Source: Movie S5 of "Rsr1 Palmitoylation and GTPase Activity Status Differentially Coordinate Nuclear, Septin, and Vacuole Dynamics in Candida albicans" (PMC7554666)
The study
The authors delete or mutate Rsr1, a Ras-like GTPase involved in directional growth, and compare how yeast cells and hyphae organise their nuclei, septins, vacuoles and branches.

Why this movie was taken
It is one of several time-lapses following nuclei and septin rings in living hyphae of the rsr1Δ mutant (RSR1 disrupted by CRISPR-Cas9); no control strain is shown here. Nop1 (a nucleolar protein, marking nuclei) and Cdc3 (a septin, marking septin rings) are both fluorescently tagged and both appear green; the caption calls the Nop1 tag GFP, the strain list YFP. Calcofluor white (2 µg/ml, cyan/blue) stains cell walls and primary septa; newly growing zones do not bind it. Hyphae are induced in serum medium. Single panel; each frame is a maximum projection of a spinning-disk confocal z-stack, one every 3 min, played at 3 frames per second. About 63 frames; no clock or scale bar is visible.

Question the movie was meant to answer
In a hypha lacking Rsr1, where and when do nuclei divide and move relative to the septin ring and the mother and daughter compartments?

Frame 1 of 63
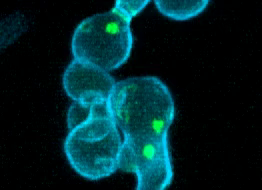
Each yeast-form *Candida albicans* cell here normally has one nucleus, and Nop1 marks the nucleolus within it. In serum, such a cell sends out a hypha that extends from its tip. Septins such as Cdc3 assemble into a ring that marks the future septum. In normal hyphae septins first form a loose basal band, and the first true ring lies inside the germ tube [PMC4398349]. In wild-type hyphae followed at one frame per minute, none of 42 divisions spanned the ring plane: the nucleus divided inside a compartment, and one sister then travelled through the ring [PMC4767323]. Rsr1 helps position polarity proteins, so the movie asks whether nuclear division still matches the ring and compartments without it.

The cells are still largely yeast-like, some in a clump, with calcofluor outlining their walls. The upper round cell holds one compact nucleolus close to the neck, where a Cdc3 band joins it to its neighbour. The large lower cell opens into a broad outgrowth, with one nucleolus near the junction and another just inside the outgrowth. These are probably two nuclei of one cell, perhaps from a recent division, but overlapping cells in the projection could also explain the pair. No distinct ring separates them. A faint arc on the far side of the large cell may be cortical septin at an old division site or an emerging one; later frames should tell.

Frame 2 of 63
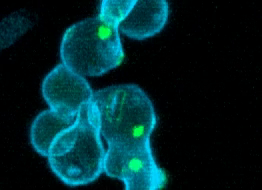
Two cells now show Cdc3 patches at what are probably new polarised growth sites. In *C. albicans*, septins gather at the cortex as a bud or germ tube emerges. The upper round cell has a patch on a slight point in its free flank, and the large lower cell has one on the side of its outgrowth. There the septin lies just beyond the strongly stained wall, as expected if new wall has not bound calcofluor. However, the clump has shifted and probably rolled, so these patches may have turned into view rather than assembled within 3 minutes.

The faint arc in the large cell now looks like a loop around a short calcofluor-rich streak, which favours septin at an old division site, such as a bud scar seen obliquely, over an emerging one.

The nucleoli show no division. The lower pair lies slightly farther apart, one on each side of the junction, but rolling could account for that, and no ring is clear between them.

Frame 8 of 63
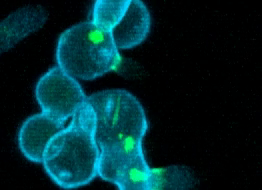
Both cells have now pushed out germ tubes at their Cdc3 patches, confirming these as genuine growth sites. Each new tube is dim because its fresh wall has not bound calcofluor. Cdc3 stays at the base while the tip advances, so at this stage septin marks the neck rather than a ring inside the tube. The lower tube is broader and lengthened mostly in the first 9 to 12 minutes, though its faint tip makes the later slowing uncertain.

The nuclei have not followed. The round cell's nucleolus remains near the old neck, away from its tube. In the large cell, the upper nucleolus wanders to the junction, back into the round part, then down again, probably moved by cytoplasmic microtubules. The lower one shifts against the new neck and stretches toward it, without crossing. A small dot by the upper nucleolus appears only now, too briefly to indicate division.

The internal septin lines persist beside the calcofluor streak without an outgrowth, further favouring an old division site.

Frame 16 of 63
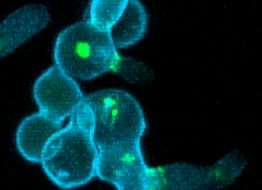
Both nuclei of the large cell apparently enter mitosis together between frames 9 and 11, but their products go to different places. The upper nucleolus is replaced by two smaller bodies that afterwards lie close together in the round part, so it probably divided inside the mother compartment. The lower nucleolus shrinks to about two thirds in frame 10, just as a dim focus appears in the germ tube immediately beyond the Cdc3-marked neck. That focus then travels forward to where the tube narrows by frame 16. It is probably the lower nucleus's sister, faint because it lies out of focus, and it moves too freely to be an incipient septin ring. The bodies shuffle across the junction, so their identities are uncertain, and without a chromatin or spindle marker nucleolar fragmentation remains possible.

The lower germ tube meanwhile elongates well and bends. In frame 16 the Cdc3 at its base begins to part into two bands, about 15 to 18 minutes after the probable mitoses, as expected when a septin ring splits before septation.

The round cell's nucleus approached its new neck, then retreated to the cell interior, undivided. Its tube barely lengthened, so nuclear approach alone did not commit it to crossing or division.

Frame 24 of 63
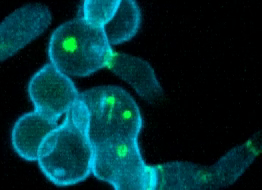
The large cell is now completing cytokinesis at the base of its germ tube. The two Cdc3 bands that began to part in frame 16 separate fully, and a calcofluor-rich plate brightens steeply between them from frame 17 to about frame 22, as chitin fills the primary septum. Splitting began 15 to 18 minutes after the probable mitoses, consistent with mitotic exit triggering septation.

Three nucleoli remain on the mother side. The two in the round part move apart, and the smaller one roughly doubles its Nop1 signal by frame 24, as a daughter nucleolus would when it regrows and a fragment would not. The faint, mobile focus in the tube reaches the narrow stretch by frame 18 and then drifts back toward mid-tube, as a nucleus would after arriving in a daughter compartment. The septating cell has therefore probably put three nuclei on one side and one on the other. At the tip a distinct Cdc3 ring appears by frame 22 and is left behind as the apex advances, probably marking the next septum; wild-type hyphae lay down rings at the passing tip in the same way [PMC4767323].

The round cell's nucleus again approaches its neck, stretching and turning, then retreats undivided, probably under shifting microtubule forces. Its tube meanwhile lengthens and bends, so tip growth is proceeding without a nucleus entering it.

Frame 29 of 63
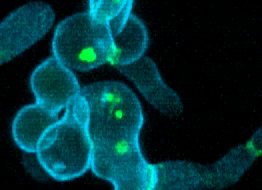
The round cell is still holding its single nucleus in the mother while its germ tube keeps lengthening, so tip growth and nuclear migration remain uncoupled. The nucleolus stretches into two lobes, rounds up again, swings toward the Cdc3-marked neck, then slides along the mother cortex beside it. The stretch reverses within one interval, so it reflects deformation or turning, probably under microtubule pulling, rather than division.

In the large cell, three main nucleoli stay behind the septum. The uppermost gains a small satellite that persists from frame 26, perhaps a nucleolar lobe or an early sign of another mitosis; small detached Nop1 spots also occur in wild-type hyphae [PMC4767323], so Nop1 alone cannot decide. At the tube base, the tube-side Cdc3 line fades to about half while the mother-side line holds by the calcofluor-rich plate, suggesting uneven septin disassembly after septation. Septin rings normally persist after cytokinesis in hyphae [PMC4398349], which makes the loss notable. The forward ring holds its position, as expected of a future septum site. The focus in the tube dims and spreads after frame 24 but a diffuse trace stays in the same stretch, as expected of a nucleolus moving out of the imaged depth rather than one that has left.

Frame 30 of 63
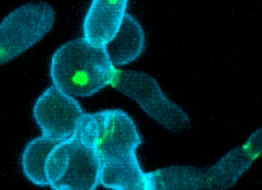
The clump has rolled within a single 3-minute interval, so most of what looks new is a change of view rather than physiology. The large cell appears foreshortened and its mother-side nucleoli are no longer visible. Three nuclei are unlikely to have vanished together; they probably lie outside the imaged depth or crop, so their loss here says nothing about division. The fate of the satellite beside the uppermost nucleolus is lost with them.

The same cell again shows Cdc3 lines beside the calcofluor-rich streak, so the old division site persists.

The round cell still keeps one compact, undivided nucleolus, away from the neck. Its Cdc3 now appears as a clear band across the tube base, with no nucleolus beyond it. The forward ring in the other tube stays assembled, while Cdc3 at that tube's septated base remains weak.

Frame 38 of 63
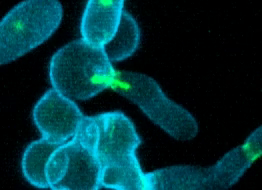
The round cell's nucleus has finally entered the neck, ending its repeated approaches and retreats. Its nucleolus points toward the Cdc3-marked base by frame 31 and threads through it into the tube by frame 33. It then stays stretched across the neck for about 15 minutes, its leading end drawing back by frame 36 and extending again while most Nop1 remains in the mother. Entry is thus fast but onward movement stalls, probably because microtubule forces pull both ways on a nucleus held at the neck; delays at the ring also occur in wild-type hyphae [PMC4767323]. Nop1 stays one connected body, so this is migration rather than division. The tube lengthens only modestly and its tip rounds out.

The nucleus in the other tube probably divides here. One dim focus is seen in frame 32, and by frame 34 there are two, parting in opposite directions. The brighter one moves up to the forward Cdc3 ring and sits within it in frame 36, then can no longer be told from it; the other goes back toward the septated base and lies mid-tube in frame 36. That would be a division inside the compartment with one sister sent through the ring, about 70 minutes after the previous mitosis. Both bodies are faint and out of focus, so two nuclei present all along is not excluded.

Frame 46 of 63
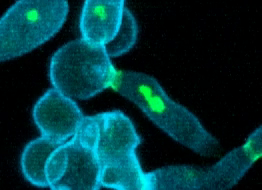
The round cell has delivered its whole nucleus into the germ tube, leaving no visible nucleolus in the mother. Most Nop1 shifts to the tube side by frame 39, the trailing end is nearly through the neck by frame 41, and the nucleolus is clear of it by frame 42. Crossing thus finishes within about 12 minutes of the long stall, suggesting that tube-directed pulling, probably by dynein on cytoplasmic microtubules, finally won.

The nucleolus then rounds up, advances slowly and, in frame 46, stretches into two unequal, connected lobes. Mitosis may be starting entirely on the daughter side of the persistent Cdc3 collar, but earlier stretches reversed. Tip growth also picks up from about frame 42, roughly threefold, with a narrowing apex of dim new wall.

In the other tube, a dim focus is again visible from frame 41, well behind the forward septin ring, and stays near there. It fits the sister that moved back from the ring. The forward sister is not seen again; it has probably passed beyond the part of the hypha in view.

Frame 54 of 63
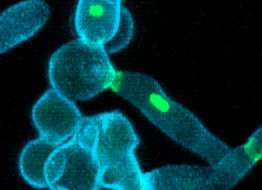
The round cell's nucleus is now parked in the germ tube, undivided, about 36 minutes after clearing the neck. The two lobes I read as possible mitosis merge into one body by frame 47, so that stretch was another deformation. The trailing lobe drew up to the leading one, and the nucleolus then stays a short, variable oval with little net advance. Microtubule forces from the two ends of the tube may now be roughly balanced; the nucleus is probably still in interphase, although Nop1 cannot establish this.

The mother remains without a visible nucleolus, and Cdc3 persists as an unsplit collar at the neck. If the nucleus divides where it now sits, a daughter would have to travel back through the collar to repopulate the mother. The tip meets the other hypha by about frame 49 and keeps growing: the zone where their walls overlap broadens steadily to frame 54, so the tube is passing over or under the obstacle rather than stopping or turning. Hyphae lacking Rsr1 fail to reorient on contact with small obstacles [PMC4371639], but two hyphae at different heights would look the same.

The other tube keeps its forward Cdc3 ring, but the dim focus behind it is lost from view.

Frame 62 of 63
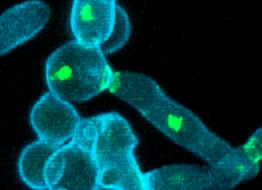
The round cell's nucleus has divided, starting inside the germ tube and sending one daughter back through the Cdc3 collar to the empty mother. In frames 55 and 56 the nucleolus lengthens into a narrow bar, still one body and entirely on the tube side; by frame 57 one nucleolus sits in the mother beside the neck and the other farther along the tube. Separation and crossing therefore took at most 3 minutes, far faster than the outward migration, consistent with an elongating anaphase spindle driving it. A tiny Nop1-like dot just beyond the collar fades soon after, perhaps nucleolar material trailing the returning daughter. That daughter reaches the mother's far side by frame 59, probably pulled by cytoplasmic microtubules.

Septation follows: by frames 61 to 62 Cdc3 resolves into two bands flanking a brighter calcofluor plate, so ring splitting follows nuclear separation by roughly 12 minutes. Both compartments thus inherit a nucleus, although the septin ring stayed at the neck and division began beyond it. Without a control, this cannot be attributed to losing Rsr1.

From frame 55 a rounded outgrowth emerges on the far side of the other hypha, in line with this tube and about when its tip should have crossed, so it is probably that tip; a branch of the other hypha is less likely. A Cdc3-like spot appears near it from about frame 59. The dim focus in the other tube is visible again from frame 55.

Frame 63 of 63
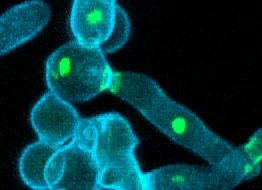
The round cell is finishing the division described last time, with a septum closing between its two nuclei. The calcofluor plate at the neck forms a more continuous, brighter band between the two Cdc3 lines, as expected when chitin keeps filling the primary septum inside a split septin ring. Both lines persist, so septin disassembly has not visibly begun; complete closure cannot be read from the stain alone.

The two nuclei now move independently. The tube's nucleolus rounds up and edges tipward, while the mother's turns and lengthens along the far side, probably by nuclear rotation rather than a new mitosis. A faint spot at the mother's cortex stays put as the nucleolus shifts, so it may be a new Cdc3 patch, though shed nucleolar material is possible.

In the other tube, the dim focus remains and looks sharper well behind the forward ring, supporting an out-of-focus nucleolus. The outgrowth on that hypha's far side keeps its Cdc3-like spot. Overall, one nucleus crossed the collar, began dividing beyond it, and returned a daughter before septation.

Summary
Hyphal growth requires tip extension, nuclear migration and septation to be coordinated. By 21 min (frame 8), two cells had extended germ tubes, with Cdc3 at their necks and their nuclei left behind. In the round cell, the nucleus approached the neck repeatedly, entered it at 90–96 min, stalled across it, and cleared it by 123 min. Its nucleolus was still one body in the tube at 165 min; by 168 min it was two, one of them back in the mother, probably driven there by an elongating spindle. Cdc3 split around a calcofluor-stained septum by 180–183 min, leaving one nucleus in each compartment.

The large cell behaved differently. Its two nuclei probably divided together at about 24–30 min: the upper within the mother, the lower sending a faint sister through the neck into the tube. Cdc3 at the tube base split from 45 min and a septum filled between the bands, with three nucleoli on the mother side and probably one in the tube. A second Cdc3 ring formed at the tip by 63 min. The tube nucleus probably divided again at 93–99 min, one sister moving into the forward ring and the other back. Rolling of the clump later hid the mother's nucleoli.

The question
Partly answered. In the round cell, division began in the daughter tube, beyond the neck septin, at about 165 min, and one product crossed back within 3 minutes; septation followed (frames 31–42 for outward migration, 55–57 for division, 61–63 for septation). In the large cell, one nucleus divided within the mother and the other probably delivered a sister across the neck (frames 9–16), giving an unequal share of about three to one. Its tube nucleus then probably divided between septum and forward ring (frames 32–36). Septin splitting followed division by about 12–18 minutes at both necks. Mitosis is inferred from Nop1 alone, the tube nucleolus is dim, and no plate is seen in the visible part of the forward ring. With two cells and no control, the movie cannot show how often this happens or that losing Rsr1 causes it. Wild-type hyphae also divide away from the ring plane, and some of their cells keep several nucleoli [PMC4767323].

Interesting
1. Both necks septated where Cdc3 first gathered, whereas wild-type hyphae usually place their first ring inside the tube [PMC4398349]. The basal septin may have become the division ring, or these broad tubes may be pseudohypha-like, since pseudohyphae septate at the neck even in wild type [PMC4767323]. I am confident of the site, but not the cause. Test: compare septum positions and tube widths in wild-type, mutant and RSR1-restored cells.

2. The nucleus spent about 15 minutes stretched across the neck, yet a daughter returned in at most 3. Opposing microtubule pulling may stall the interphase nucleus, while a spindle drives the return. The timing is clear; the mechanism is a guess. Test: image tubulin and histone, deplete dynein, and laser-cut microtubules.

3. The large cell probably kept three nuclei behind its septum, yet septated after only one sister had crossed. One correctly delivered nucleus may be enough to license mitotic exit for all nuclei in a shared cytoplasm, so no checkpoint failure is needed. Separately, its tube-side Cdc3 faded before the mother-side line, beginning before the clump rolled. I am moderately sure of both. Test: follow immobilised cells with histone, spindle-pole and septin markers, and compare checkpoint mutants such as *bub2*Δ.

